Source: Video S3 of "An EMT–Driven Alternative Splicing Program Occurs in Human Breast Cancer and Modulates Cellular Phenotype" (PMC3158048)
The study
The authors use immortalised human mammary epithelial cells (HMLE), in which the transcription factor Twist induces EMT, to catalogue splicing changes and test what splicing factors do to cell shape and migration.

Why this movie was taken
It is one of three matched monolayer migration movies (control HMLE/pBP, HMLE/pBP-Twist, and this one). These are HMLE/pBP-Twist cells expressing ESRP1-EGFP, an epithelial-specific splicing factor. Some cells were labelled with the green whole-cell dye CMFDA and mixed 1:20 with unlabelled cells of the same type in a confluent monolayer, so the dark areas between green cells are also occupied. Single panel, imaged every 10 min for 12 h (clock at lower left). Grey balls mark the centroids of tracked fluorescent cells. Lines are semi-automated Imaris tracks over the whole 12 h, already drawn in the first frame and coloured by time (bar at lower right: blue/purple early, yellow/white late). No scale is printed.

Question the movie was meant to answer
How, and how far, do individual Twist-expressing cells with added ESRP1 move when surrounded by neighbours in a confluent monolayer?

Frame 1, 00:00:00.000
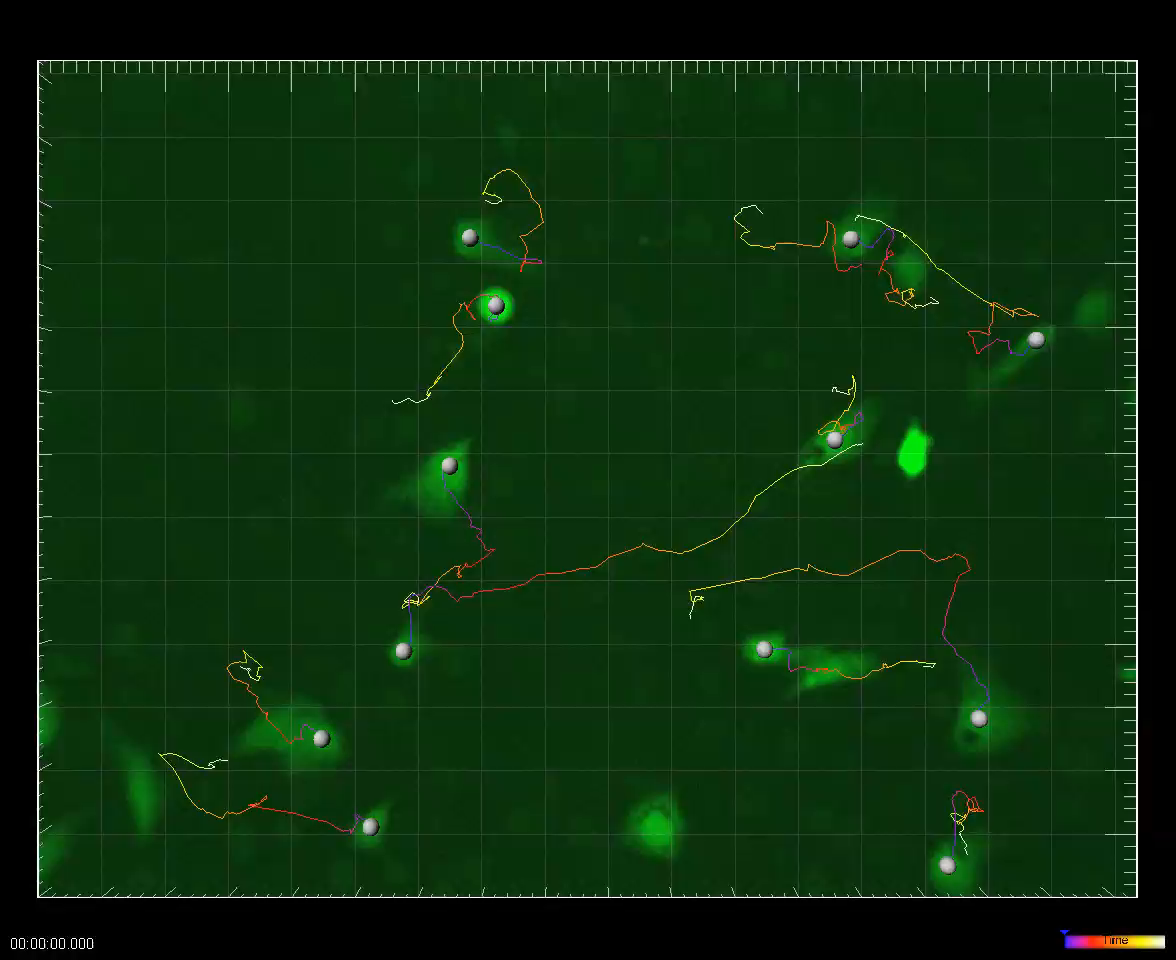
These human mammary epithelial cells carry Twist, a transcription factor that drives EMT: in such cells it typically lowers E-cadherin, loosens cell-cell junctions and lets cells crawl individually. EMT also normally shuts down ESRP1, an RNA-binding protein that favours epithelial exon choices in transcripts such as FGFR2, CD44, p120-catenin and ENAH, several of which act on adhesion or the actin cytoskeleton. Here ESRP1-EGFP has been put back while Twist remains, so the experiment asks whether restoring the splicing factor is enough to make cells move more like epithelium, held by their neighbours and travelling with them.

At the start the cells are in a mixed state. Some labelled cells are broad and spread, others are elongated or tapered, as expected of a partly mesenchymal population; one tracked cell is round, perhaps dividing or weakly attached, and an intensely bright, compact, untracked one may be unhealthy. CMFDA fills whole cells, so brightness mostly reflects dye load, not ESRP1 level. Unlabelled neighbours fill the gaps, so any labelled cell must squeeze past them or move with them. The pre-drawn tracks already predict uneven behaviour: a few cells will cross long distances on persistent paths, while others will turn back or coil near their origin.

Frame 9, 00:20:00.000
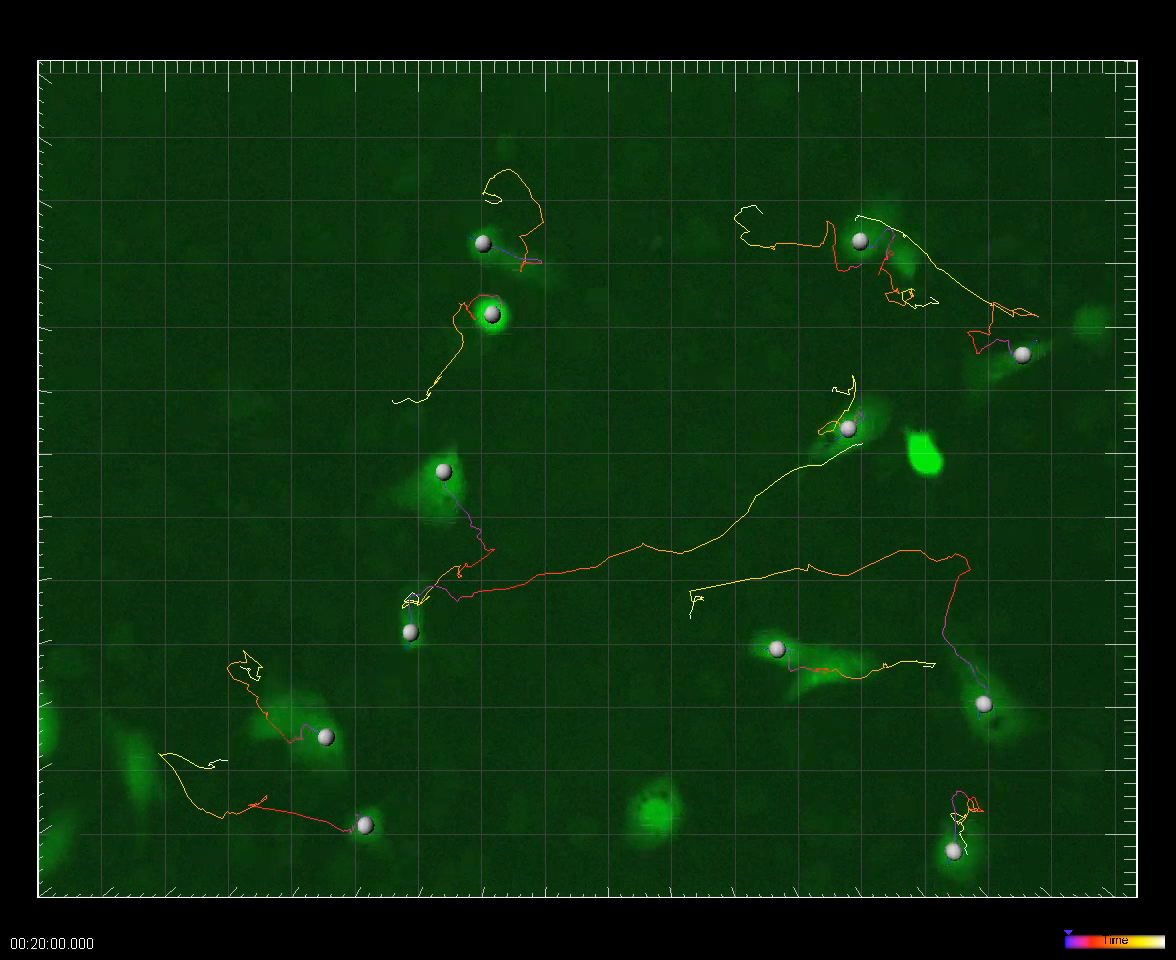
The cells are already crawling in different directions and at different rates, so each seems to use its own polarity rather than being carried by a sheet-wide flow. The fastest cover roughly a third of a cell length in 20 min, while others, including the two tracked cells at lower left, barely shift. Several travel along their long axis: the spindle-shaped cell at upper right slides toward its extended end, and the broad cell at lower right draws into a taper pointing along its path. This fits protrusion at one end and contraction moving the body after it, presumably driven by Rac/Arp2/3 actin and myosin II. Three cells in the lower right half advance in nearly parallel directions, so local coupling through unlabelled neighbours remains possible, but the elongated pair nearby does not follow.

The round cell stays round without dividing, leaving mitosis or weak adhesion open. Such a short interval cannot show what ESRP1 changes; that needs the matched controls.

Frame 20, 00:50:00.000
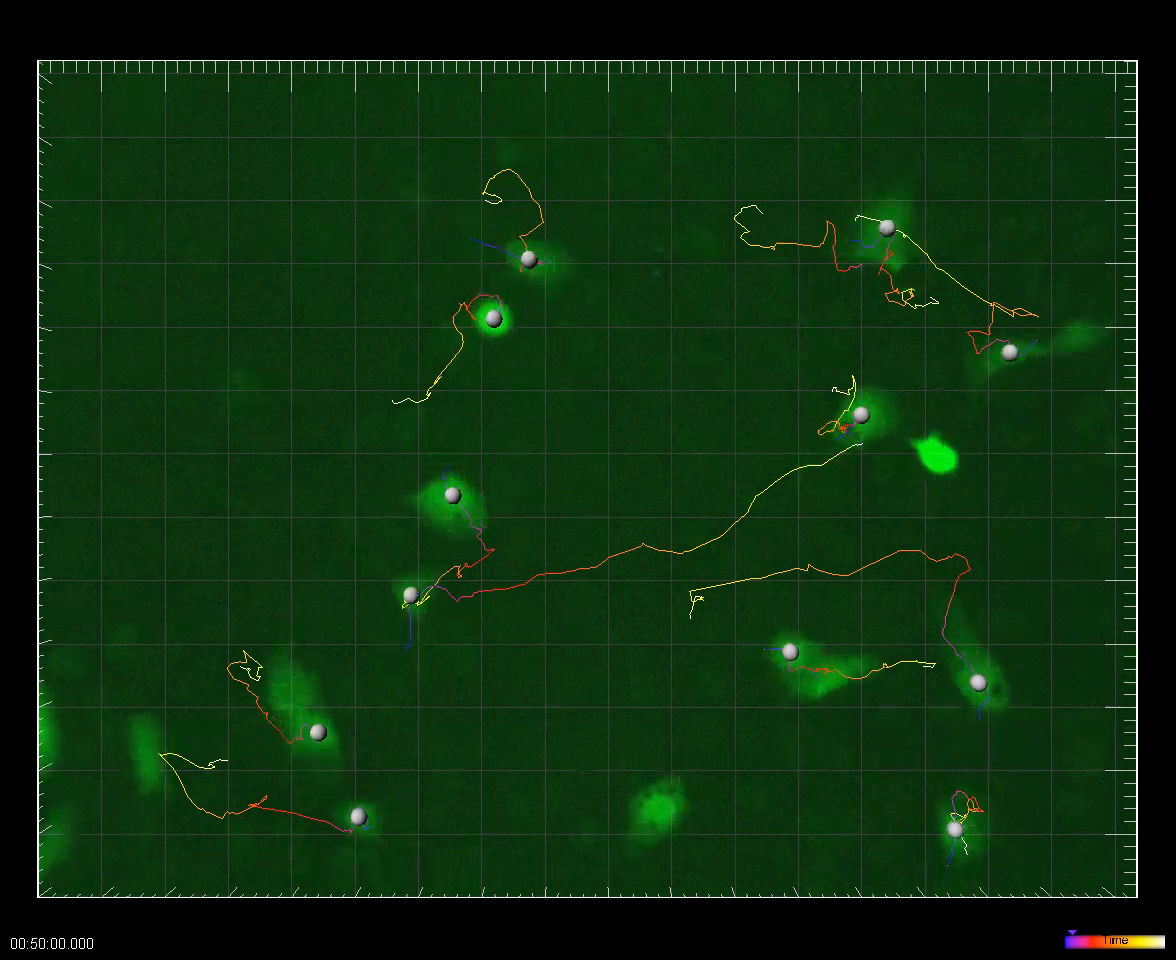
Several cells are completing a crawling step, extending first and then hauling the body into the extension. The cell just above the round one shows this best: its bulk shifts along its dim extension, fastest between 30 and 40 min, while its former end withdraws. Such pulses probably reflect myosin II contraction combined with adhesion release. The small narrow cell at the start of the longest track advances most of its own length while the triangular cell above it rounds up and moves toward it. These opposed paths argue against sheet-wide flow, although unlabelled neighbours could still steer either cell.

Near the spindle cell, a faint untracked neighbour stretches toward it as the spindle cell moves away. This could be attraction, adhesion or chance; the dye cannot show junctions.

The very bright cell shifts and develops a pointed, apparently trailing end, so my suggestion that it was unhealthy is weaker, though passive carriage remains possible. The round cell still has not divided. With Twist and ESRP1 both present, individual motility clearly persists.

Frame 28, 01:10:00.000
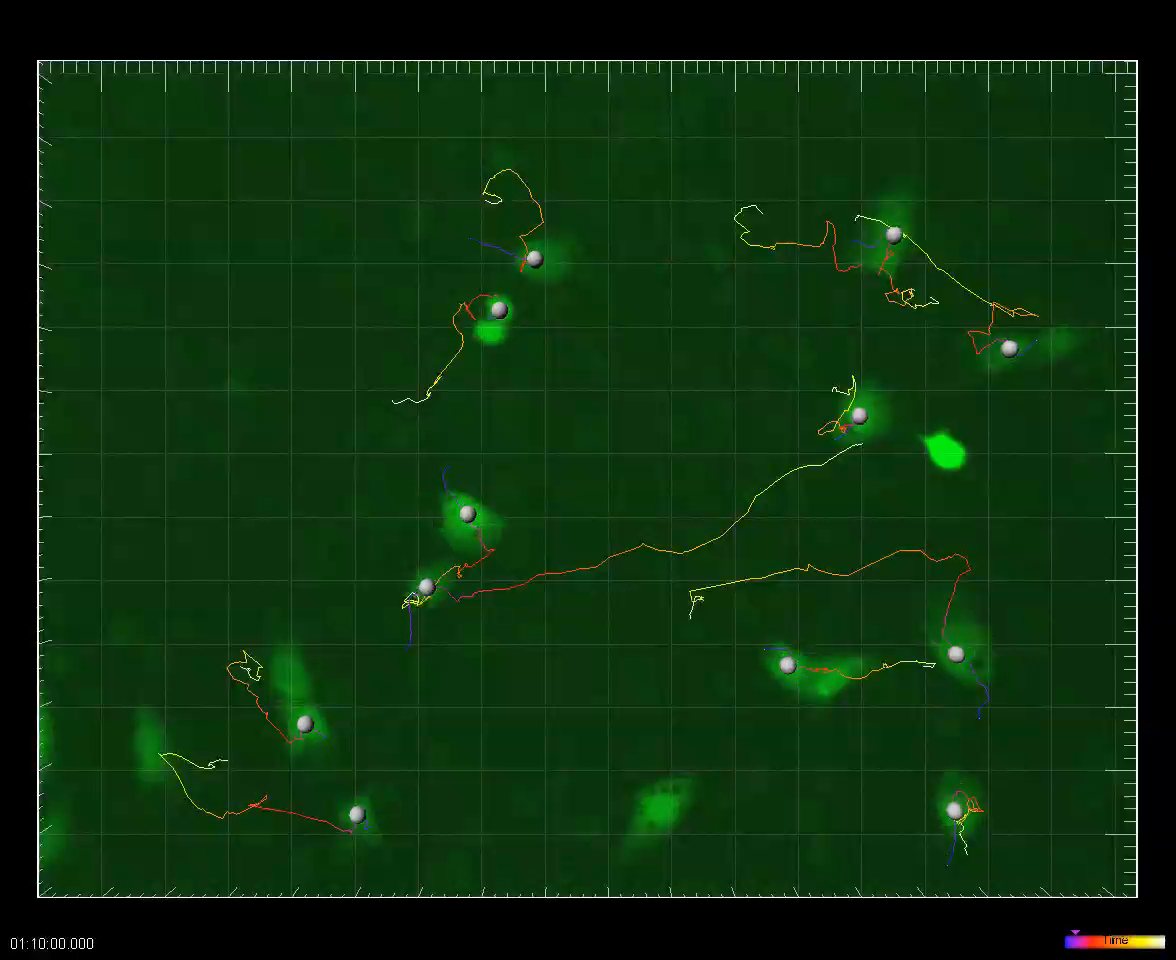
The round cell has almost certainly just divided: still a single body at 01:00, by 01:10 it is two compact, similarly bright bodies pressed together, so the furrow formed and closed to a large extent within one 10 min interval. This makes mitotic rounding the better explanation for its shape so far, rather than weak adhesion. Fragmentation by apoptosis is less likely with two smooth halves, and respreading of both daughters would settle it. The track follows only one daughter, so its step here partly reflects chromosome segregation and cytokinesis rather than crawling.

Elsewhere, the broad cell that had drawn into a taper, called the cell at right from here on, completes its step, moving into its earlier extension while its rear withdraws and its body broadens, probably through myosin-driven rear retraction. The triangular cell and the small cell below it continue to converge. Twist cells expressing ESRP1 can therefore divide within this monolayer while neighbours keep crawling on separate courses.

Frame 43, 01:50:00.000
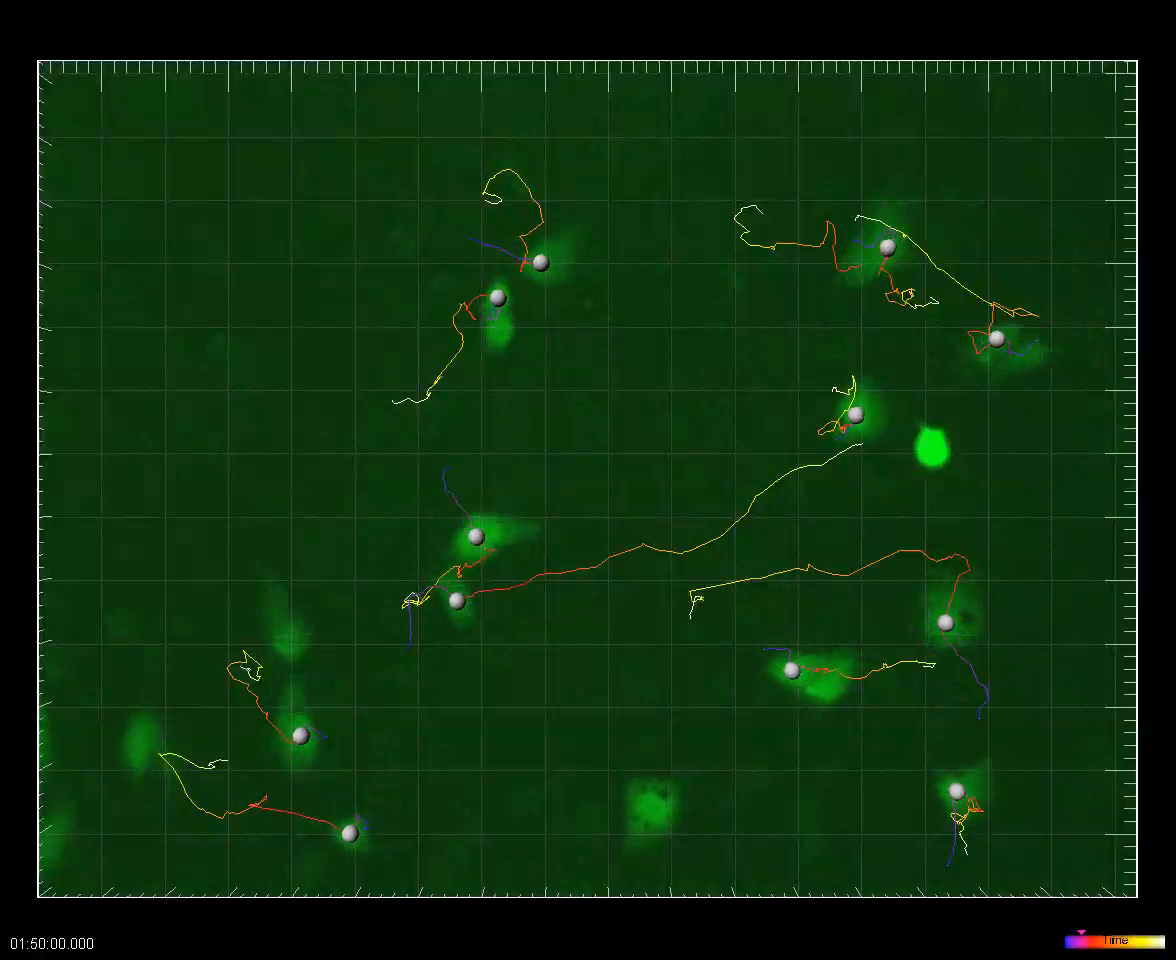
The two daughters are leaving mitosis and starting to respread: both lengthen and dim as they draw apart while still touching, as expected when rounded cells flatten and the dye path becomes thinner. This strengthens division over apoptotic fragmentation, although spreading is incomplete.

The small cell at the start of the longest track has turned and keeps an even pace, moving a little over half a body length in 40 min, slower than its first dash at 00:20–00:40. It now passes below the triangular cell, which extends a long taper sideways while its body keeps descending, so protrusion and net travel are not yet aligned. Repolarisation of Rac activity could explain the turn, as could deflection by unseen neighbours.

At lower left, an untracked cell pulls away from its tracked partner; the strand between them thins and a dim tail remains on the tracked cell. This suggests lingering adhesion or slow rear release, though CMFDA cannot reveal a junction. Added ESRP1 has not kept this pair closely together.

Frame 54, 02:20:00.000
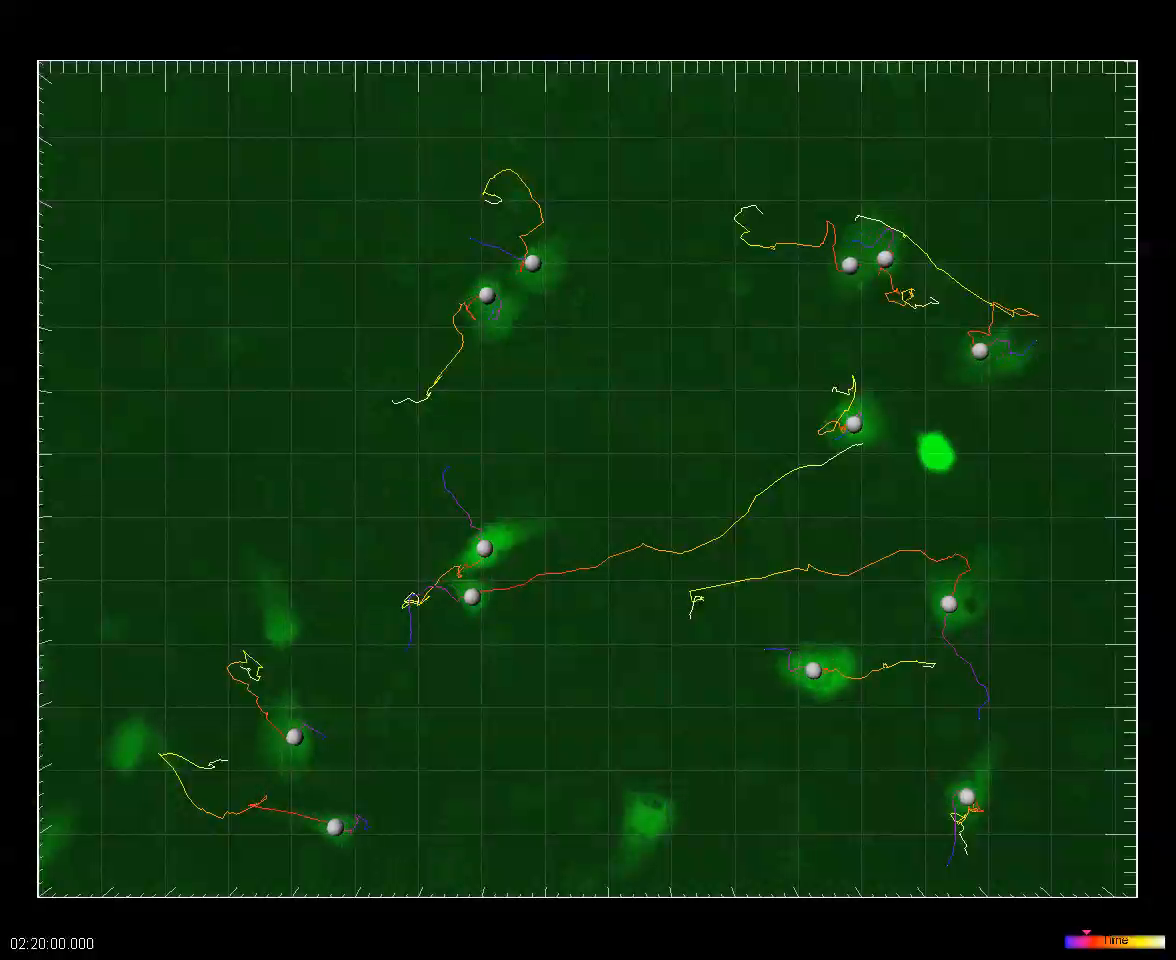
The cells keep crawling one by one, and the lower-left pair is now clearly parted. No signal bridges the gap between the untracked cell and its tracked partner; the tracked cell's dim tail has shortened only a little, so this end is still releasing slowly. Whatever linked them, a junction or a slow-releasing tail, has not held.

At lower right, the elongated pair closes up into one bright oval. Two bodies were distinct there until about 01:20: a compact tracked one, called the tapered cell from here on, and a larger untracked one. The tracked cell has crawled over or under its neighbour, so the oval is more likely overlap than one cell contracting. The lowest tracked cell on that side grows a long process while its body barely moves.

The daughters flatten and dim further, so division is now well supported. The small cell on the longest track slows to about a third of a body length in 30 min as the triangular cell closes in, perhaps hindered by contact.

At upper right, a second centroid appears in a dim, broad patch. Two labelled bodies lay apart there at the start and merged by about 00:50, with no rounding since, so these are two overlapping cells becoming separately tracked rather than another division.

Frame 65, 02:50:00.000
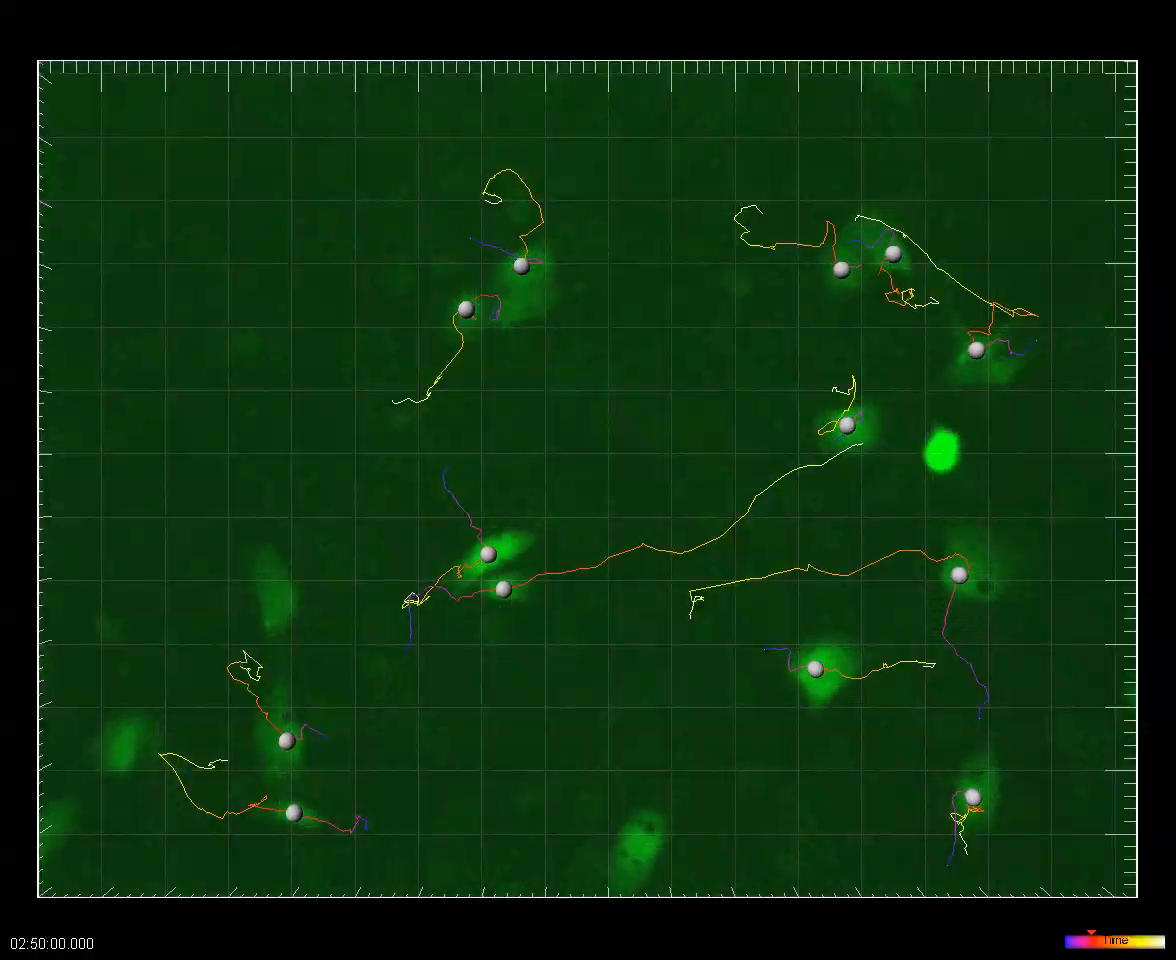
Contact does not stop the small cell on the longest track. It holds still until about 02:30, then slides beneath the triangular cell and speeds up, moving about two thirds of a body length by 02:50. Any hindrance was therefore brief, as when cells slip past each other without forming a stable junction, though dye cannot show cadherin. The triangular cell shortens its sideways taper and lengthens at the opposite end, so its polarity may be reversing.

At lower left, the lowest tracked cell accelerates along its long axis, while the one above it barely moves. The untracked cell above them both hauls its body into its extension, completing another step. At lower right, the oval pulls in its side and grows a blunt point at right angles while the tracked centroid barely moves. With two labelled cells superimposed there, the point probably belongs to the untracked one starting to extend on its own axis, though a new front of the tapered cell is possible.

The two centroids at upper right draw further apart, supporting separate cells. Movement remains individual despite added ESRP1.

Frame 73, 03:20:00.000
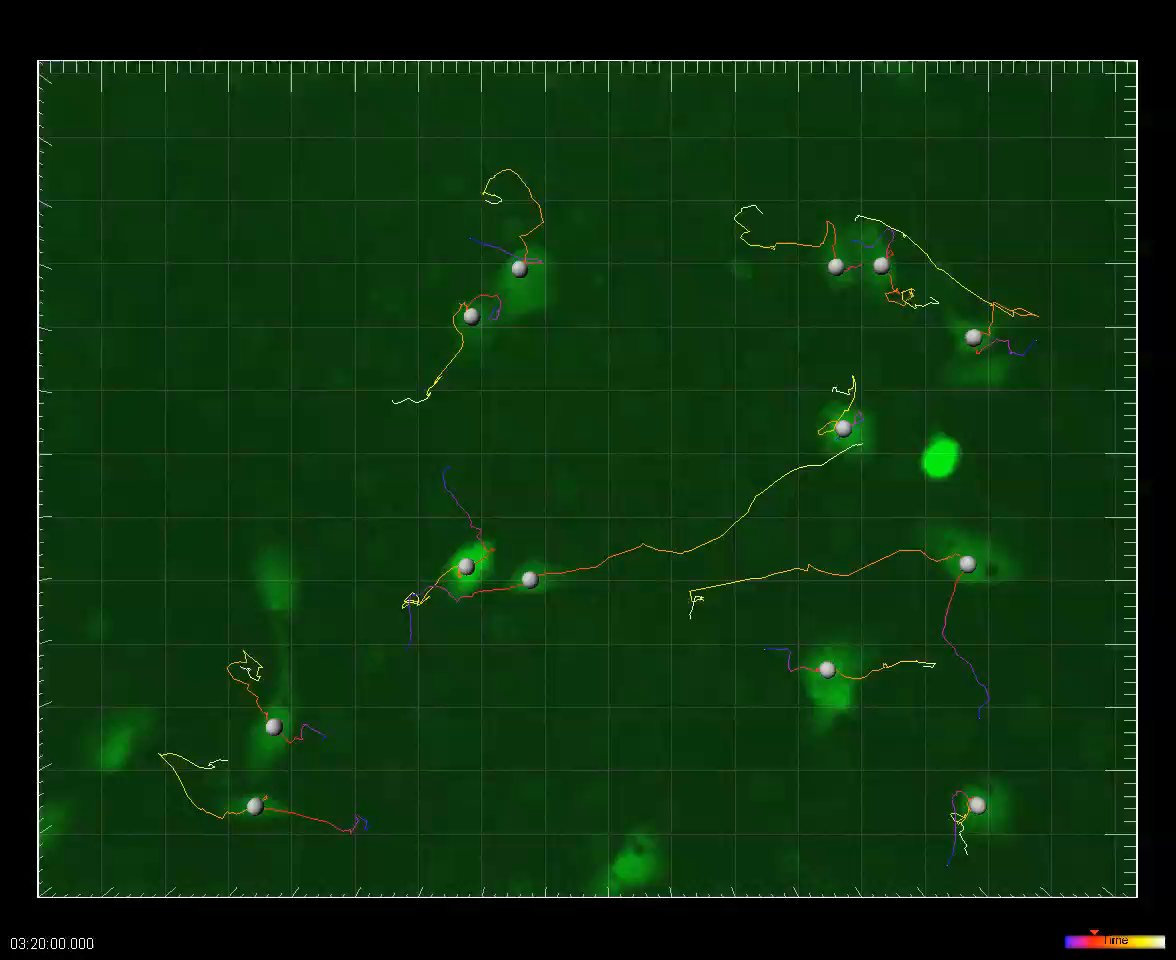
The two cells that slipped past each other are now parting in opposite directions. The small cell on the longest track covers about half a body length, moving nearly twice as fast before 03:10 as after. The triangular cell draws in its far taper, compacts to an oval and backs away, confirming the polarity reversal. Contact inhibition of locomotion, in which touching cells shift Rac activity away from the contact, could explain this; in neural crest, losing E-cadherin during EMT switches that response on through p120 and Rac1 (PMC4552721). An independent turn would look the same.

At lower left, the lowest tracked cell also moves in a burst that slows after 03:10. The tracked cell above it moves toward the untracked cell as a thin strand spans the gap between them by 03:20. The gap held no visible signal from 02:20 to 02:50, so a new protrusion is more likely than a surviving tether, although a very thin tether could have been missed.

At upper right, the paired centroids approach again, so their separation was temporary. The former spindle cell's signal splits into two patches, probably as an overlapping untracked neighbour separates, since no rounding preceded it.

